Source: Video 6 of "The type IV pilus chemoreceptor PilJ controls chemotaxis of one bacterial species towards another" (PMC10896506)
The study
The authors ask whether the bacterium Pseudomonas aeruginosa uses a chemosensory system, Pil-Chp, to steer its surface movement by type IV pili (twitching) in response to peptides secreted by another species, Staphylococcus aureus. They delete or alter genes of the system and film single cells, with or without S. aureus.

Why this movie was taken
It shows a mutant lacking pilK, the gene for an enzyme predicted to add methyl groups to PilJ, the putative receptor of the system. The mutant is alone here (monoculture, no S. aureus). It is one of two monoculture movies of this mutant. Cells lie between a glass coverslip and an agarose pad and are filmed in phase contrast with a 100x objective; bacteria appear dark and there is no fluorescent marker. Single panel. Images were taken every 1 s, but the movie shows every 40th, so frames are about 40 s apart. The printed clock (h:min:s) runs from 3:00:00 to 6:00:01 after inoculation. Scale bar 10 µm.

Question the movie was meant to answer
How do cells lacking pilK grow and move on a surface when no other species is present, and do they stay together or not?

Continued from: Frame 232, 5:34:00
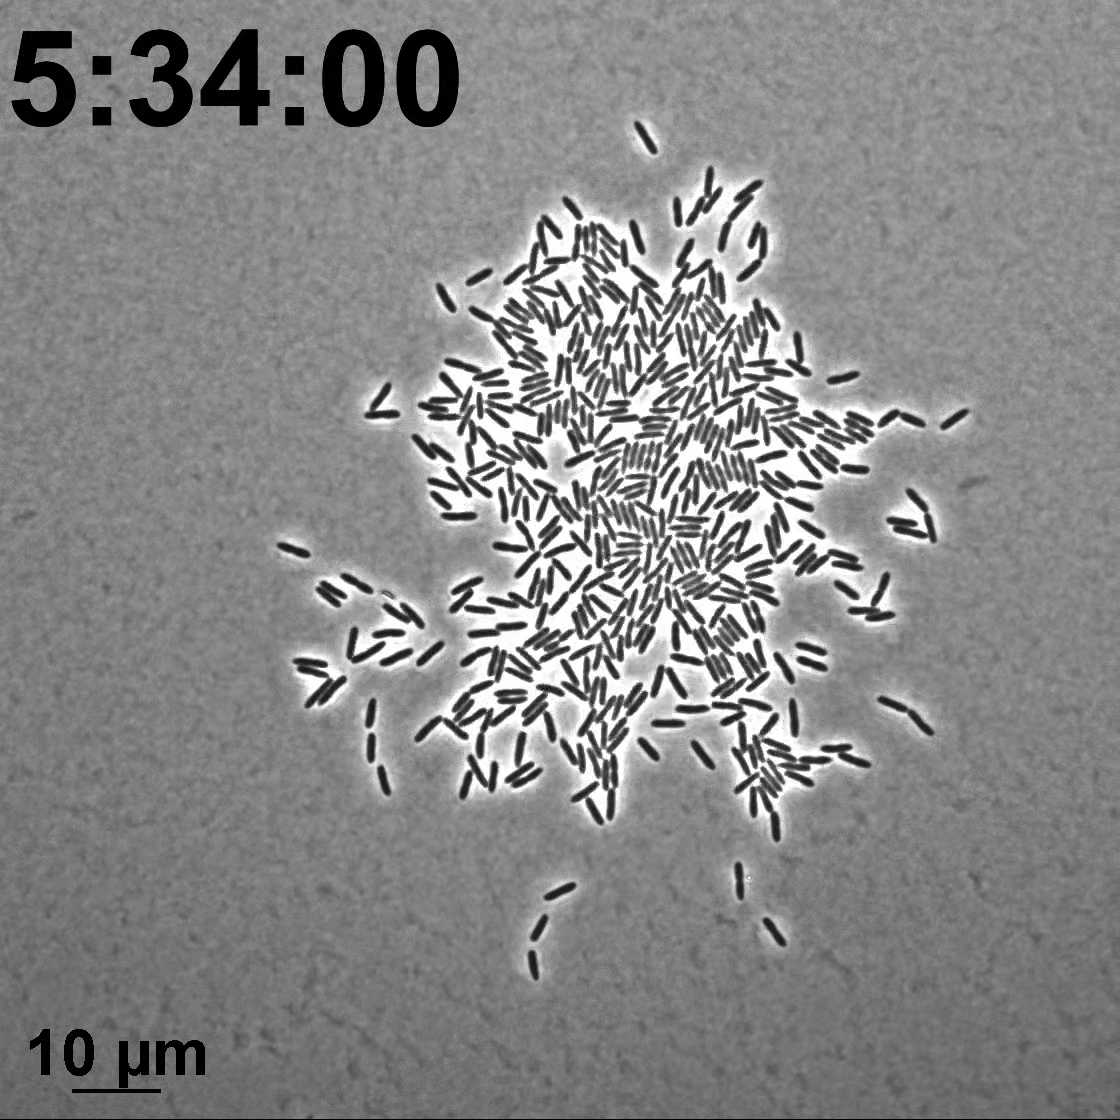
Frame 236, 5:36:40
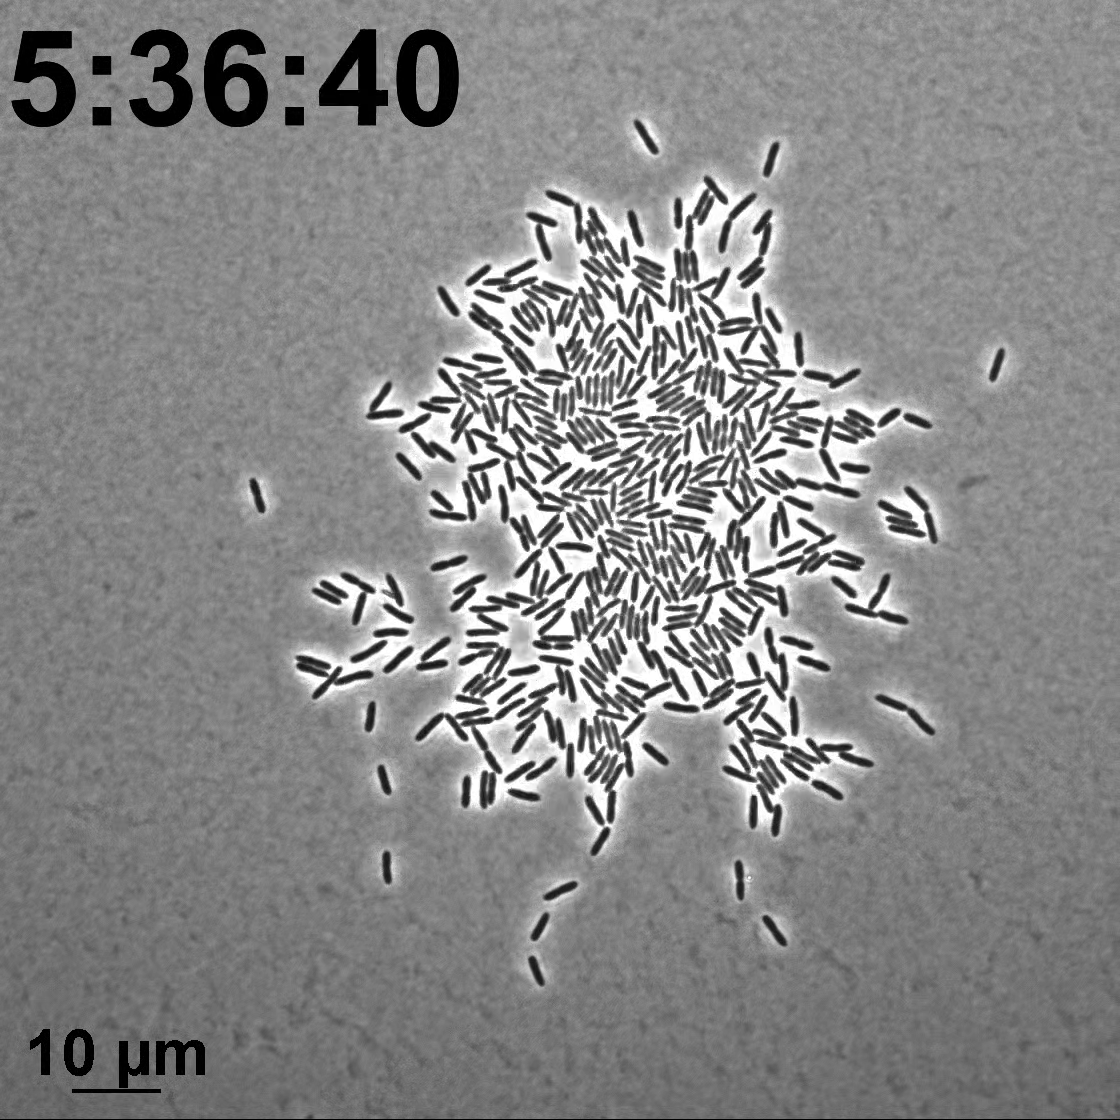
The mutant cells are making solo runs again, so the regrouping in my last note was another pause. Lone rods on opposite flanks each travel about 7–8 µm: one mainly between 5:34:40 and 5:36:00, then resting, the other barely moving until 5:35:20. At nearly 0.1 µm/s, far above growth, pilus retraction is the likely motor. Both turn as they go and move partly alongside the colony, so they are not simply driven straight away from it.

In a file of three below one flank, the leader pulls away steadily, gaining about 10 µm, while the middle rod advances about 4 µm into the leader's old place and stops. Followers may reuse a predecessor's path, but one case cannot show this. Another rod leaves the upper cluster by 5:35:20 and halts.

Contact still recaptures cells: a rod beyond the upper shoulder is linked by 5:36:00, and a rod from a lower arm nearly bridges to an outlying trio. Inside, one hole fills as another opens, and a crosswise packet lasts under a minute or so, which fits continuous mutual pulling.

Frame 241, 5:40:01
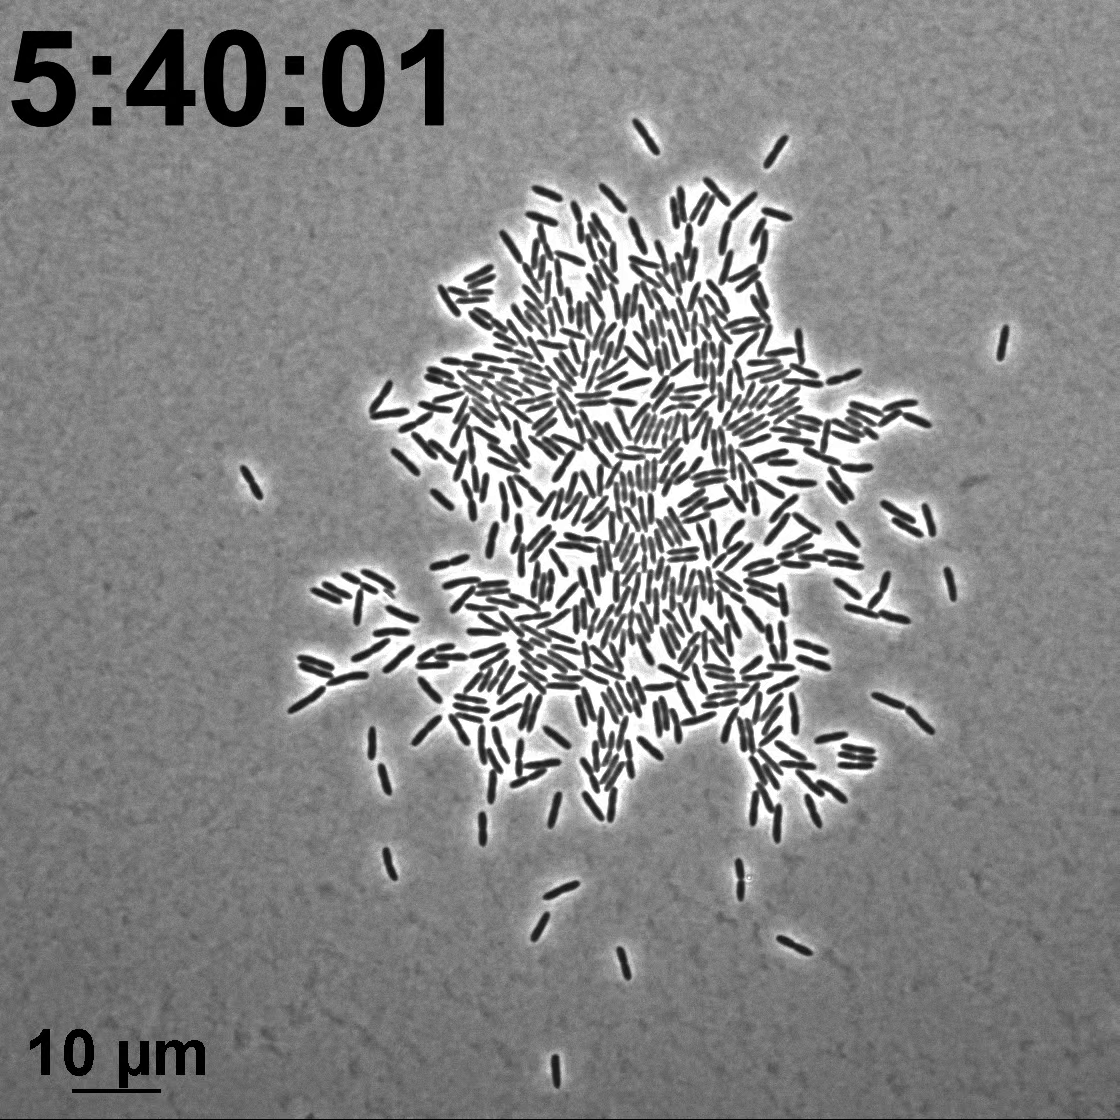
Mutant cells are now making their longest solo runs from the lower edge. Pulling starts and stops abruptly in individual cells. The outermost rod of the curved file of three below the colony stays still until 5:37:20, covers about 7 µm in the next 40 s and 5 µm in the following 40 s, then rests alone. Its two former companions do not follow. The leader that had run off the flank earlier, by contrast, now holds still. A rod from the nearest arm detaches by 5:38:00, creeps, then dashes about 7 µm after 5:39:20. Its route passes beside the companions instead of through the outermost rod's old position, so this case does not support path reuse.

Peak speeds near 0.2 µm/s again suit pilus retraction. A rod from the outlying packet also moves about 7 µm by 5:38:00 and then holds position, while other outliers only pivot or shift 1–3 µm. Neighbours with such different activity suggest control within each cell or chance adhesion, not a shared cue.

Inside, the lower-flank hole fills and packets realign within 40 s, so active pulling probably also keeps the colony mixed.

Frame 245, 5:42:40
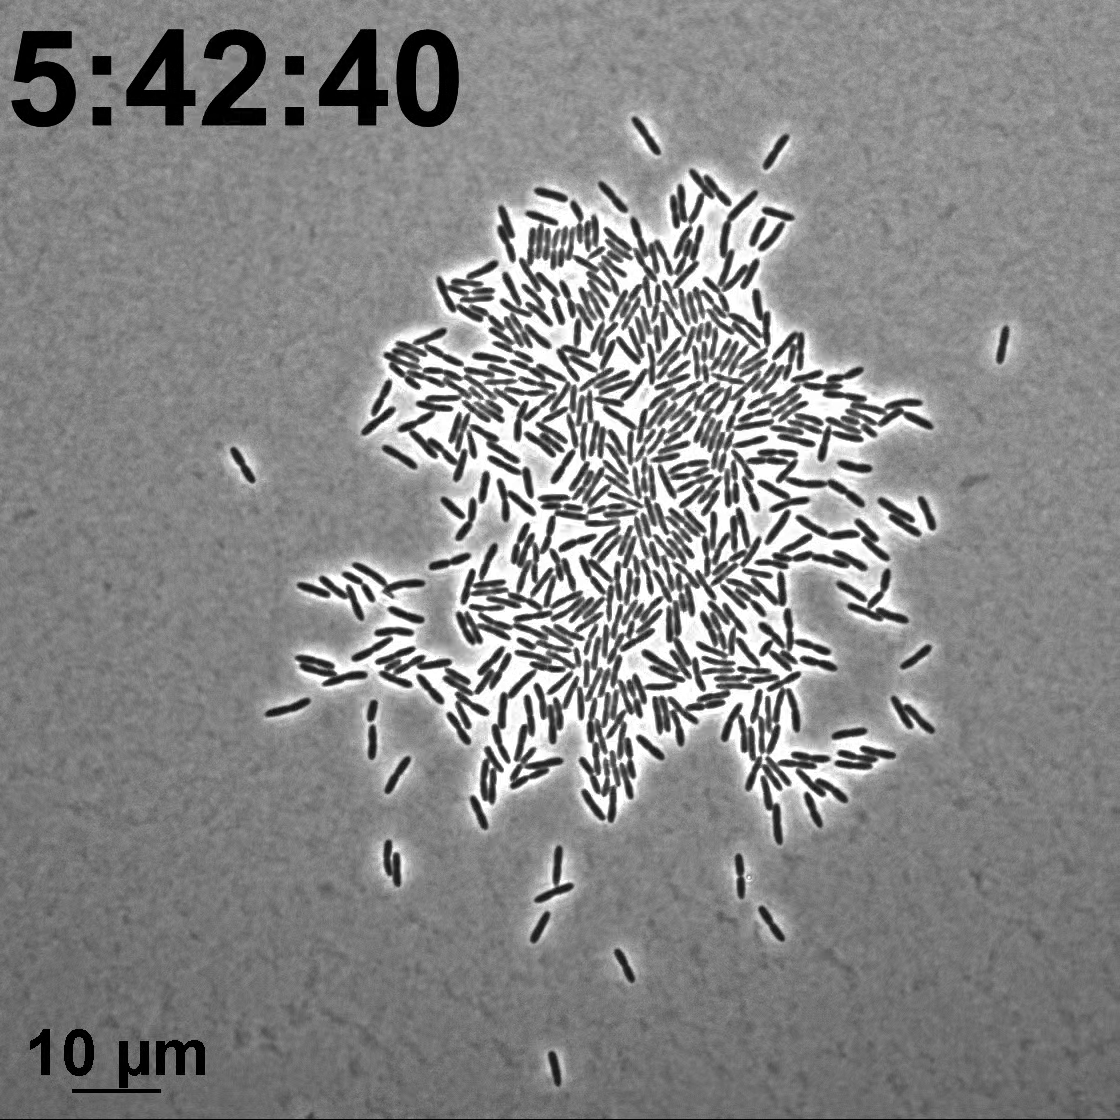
Mutant cells that move outside now mostly end up against another cell, so the fringe regroups while the outermost rods stay put or shift only 2 µm or so. Between 5:41:20 and 5:42:00 a rod below the colony travels roughly 6 µm and stops touching a lone one. Off the lower flank, a rod creeps out, reaches a stationary one end to end by 5:42:00, then lies alongside it. An outlying end-to-end pair on the opposite flank folds side by side by 5:41:20. Contact or pili probably hold such cells. Chance meetings could explain the encounters, so they do not show attraction.

Direction remains varied: one lone rod runs steadily about 9 µm alongside the colony after 5:40:40, while another steps 3 µm back toward it, then rests.

A shoulder packet also advances about 4 µm in steps, as a raft might. Inside, a parallel packet near a lower arm forms and breaks up within about 40 s, and central rods fan into a spoke-like array, consistent with continued active pulling.

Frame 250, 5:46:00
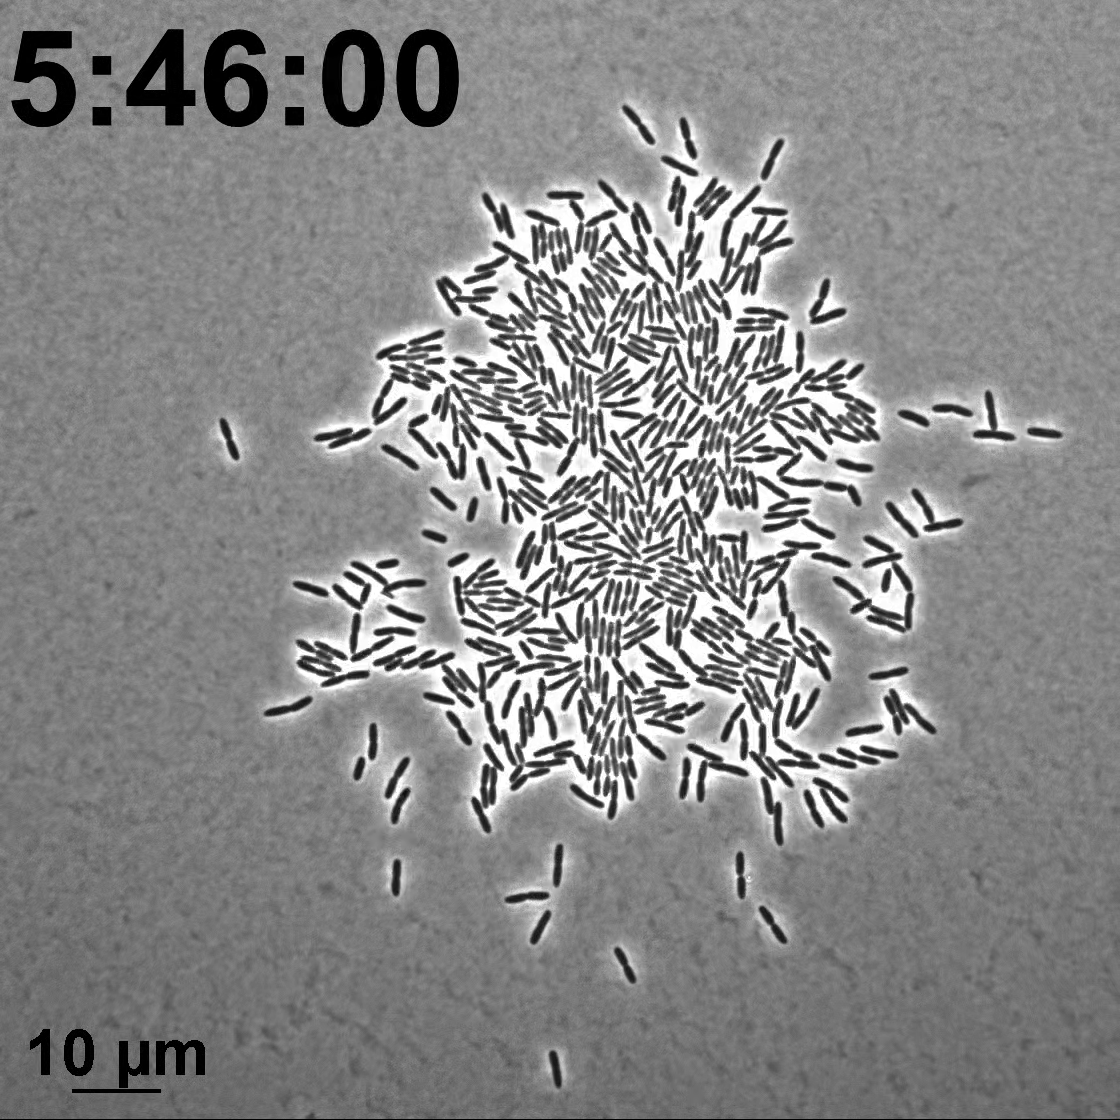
The mutant cells are pushing outward again on the side that had been quiet, and this time a file of rods strings out behind a leader. From a flank arm tip, a rod advances about 13 µm, at a steady 0.1 µm/s or so until 5:44:40, then stops. Others follow more slowly and spread out with gaps between them, so followers are not simply towed. Meanwhile the nearby lone rod, almost still until 5:44, moves about 7 µm sideways and ends touching the file. That could be chance, or attachment of its pili to a neighbour.

Separation and joining also occur in the same cell: below the colony, one of two side-by-side rods moves about 4–5 µm back toward it by 5:43:20 and lines up with another rod. A constricted rod in the flank notch separates into two short, probably newborn, daughters that drift apart, suggesting division can supply loose cells.

The four farthest rods below the colony remain parked, so activity still varies among individuals. Inside, packets realign while a gap opens near one flank.

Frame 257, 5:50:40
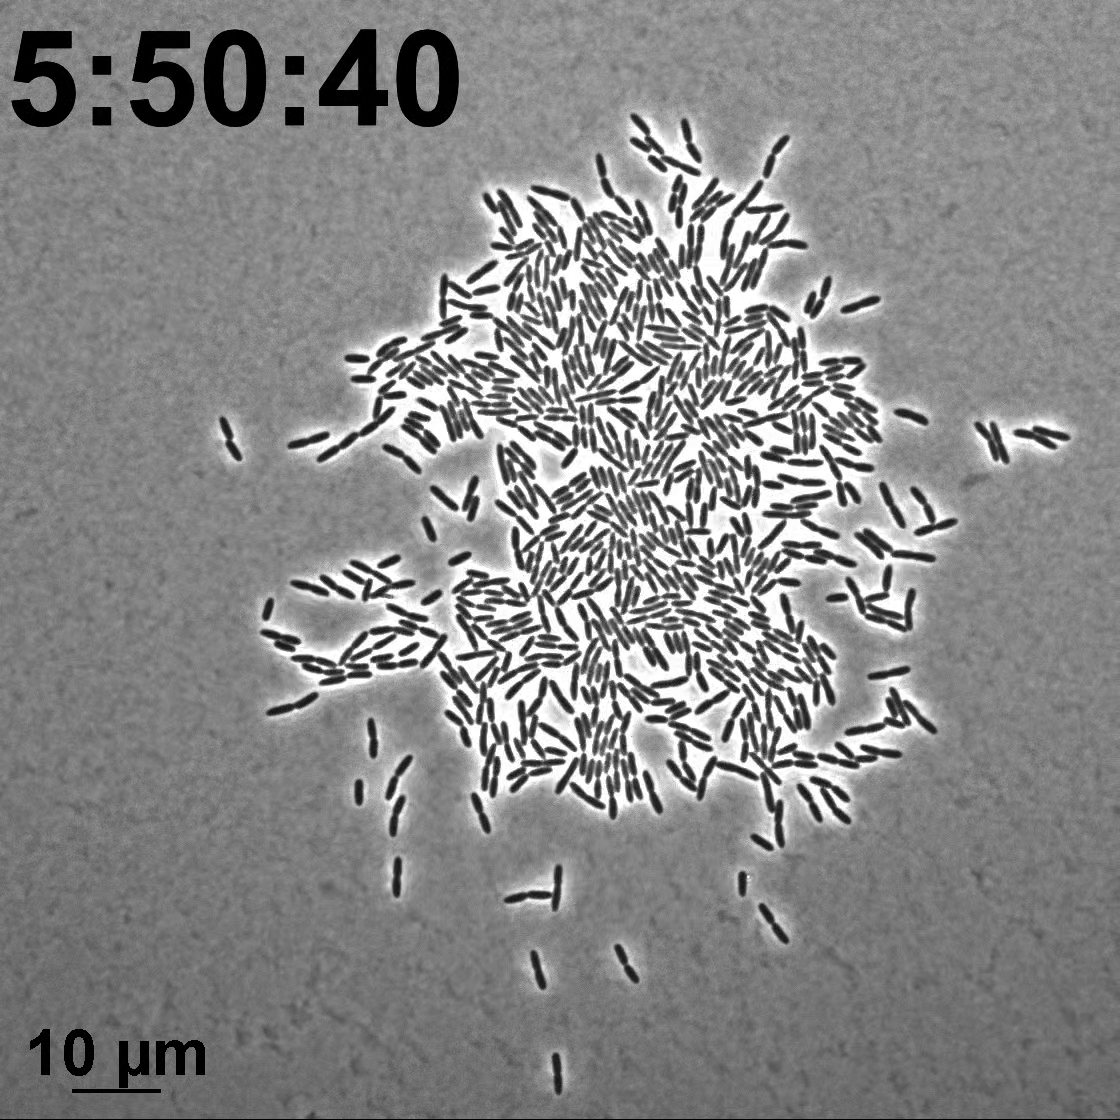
The mutant fringe keeps reshuffling, and one division there shows newborn sisters behaving differently. Below the colony, a constricted rod separates into two short daughters; by 5:50:40 one lies about 3 µm away beside the nearest arm tip while its sister stays put. Sisters inherit similar contents, so the difference may reflect pole-specific pilus activity, though chance adhesion would do as well.

The file that had strung out from the flank breaks. Its outer rods bunch into two small packets, mainly after 5:48, while one rod stays behind near the arm. This recapture suits weak pilus or contact adhesion. Dash-and-pause motility also persists: a rod from a trio below the colony holds until 5:50:00, then moves about 5 µm outward within 40 s, while a former companion meets the third cell end to side. The farthest lone rods barely move.

On the opposite flank, an outlying group curves outward about 4 µm and sheds a short rod. Inside, the flank notch opens wider as neighbouring rods align into a packet, and a gap on the other side fills, consistent with continued mutual pulling.

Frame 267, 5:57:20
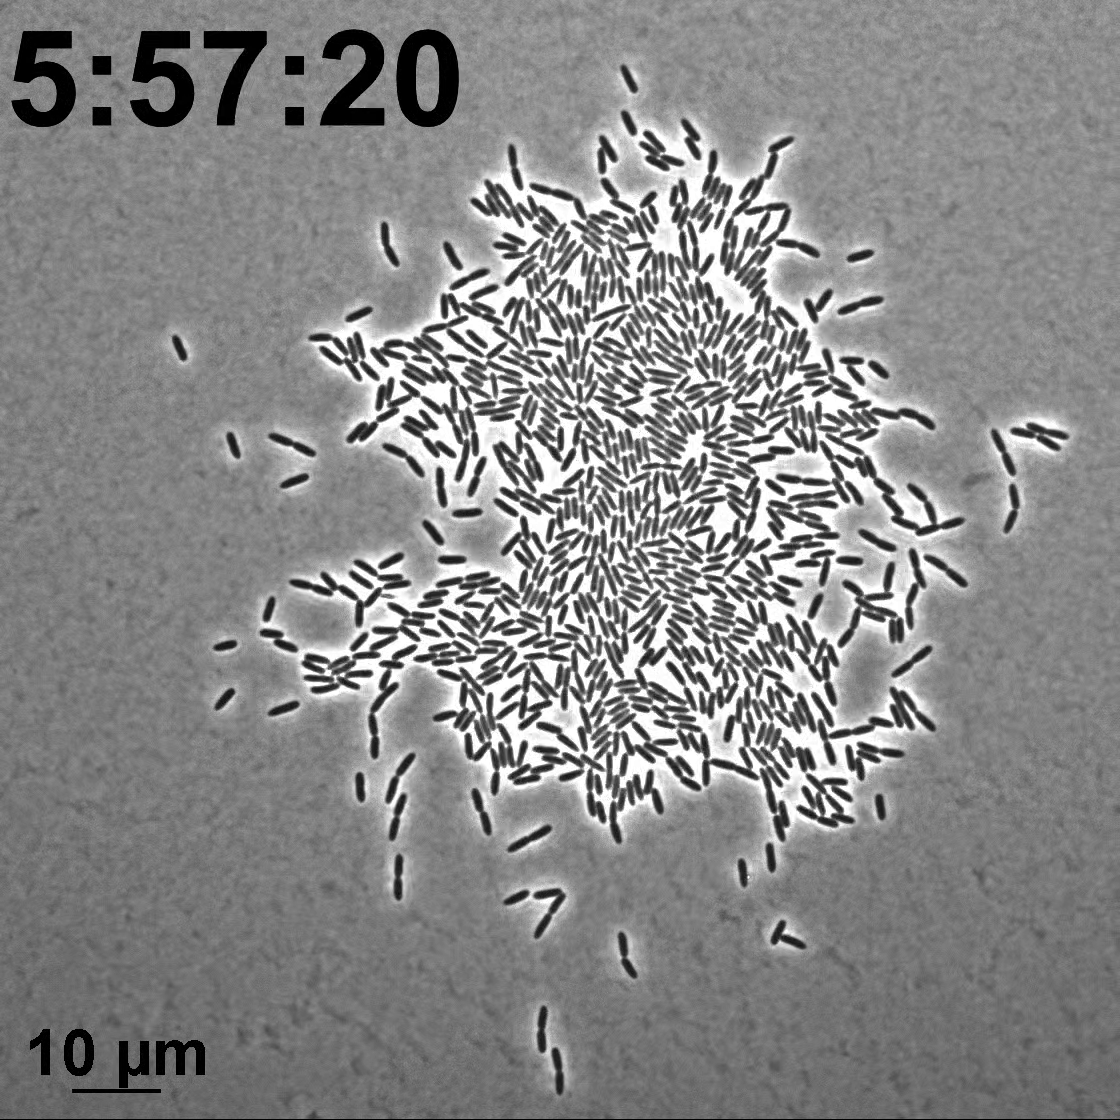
The mutant cells are extending their reach on several sides, and division feeds this, because a rod that was barely moving can yield a daughter that travels. The constricted lone rod off the upper flank splits by 5:54; one daughter creeps about 8 µm farther out by 5:57:20 while its sister stays put. Below the colony, another constricted rod becomes two touching daughters that remain together, so separation does not reliably trigger travel. The traveller's steady 0.04 µm/s or so, slower than earlier dashes, still exceeds growth and suits weaker or often-interrupted pilus pulling.

At the top a rod appears about 5 µm beyond the previous front by 5:55:20, then stops. Contact also recurs: between 5:56:00 and 5:56:40 a rod below the colony moves about 4–5 µm outward, meets the farthest lone rod nearly end to end, and stays. The opposite-flank pair instead slides from side by side to end to end.

Inside, a lower gap fills, rods fan into a spoke-like array and the lower flank arm merges more broadly with the group, so exits have not dissolved the crowded core.

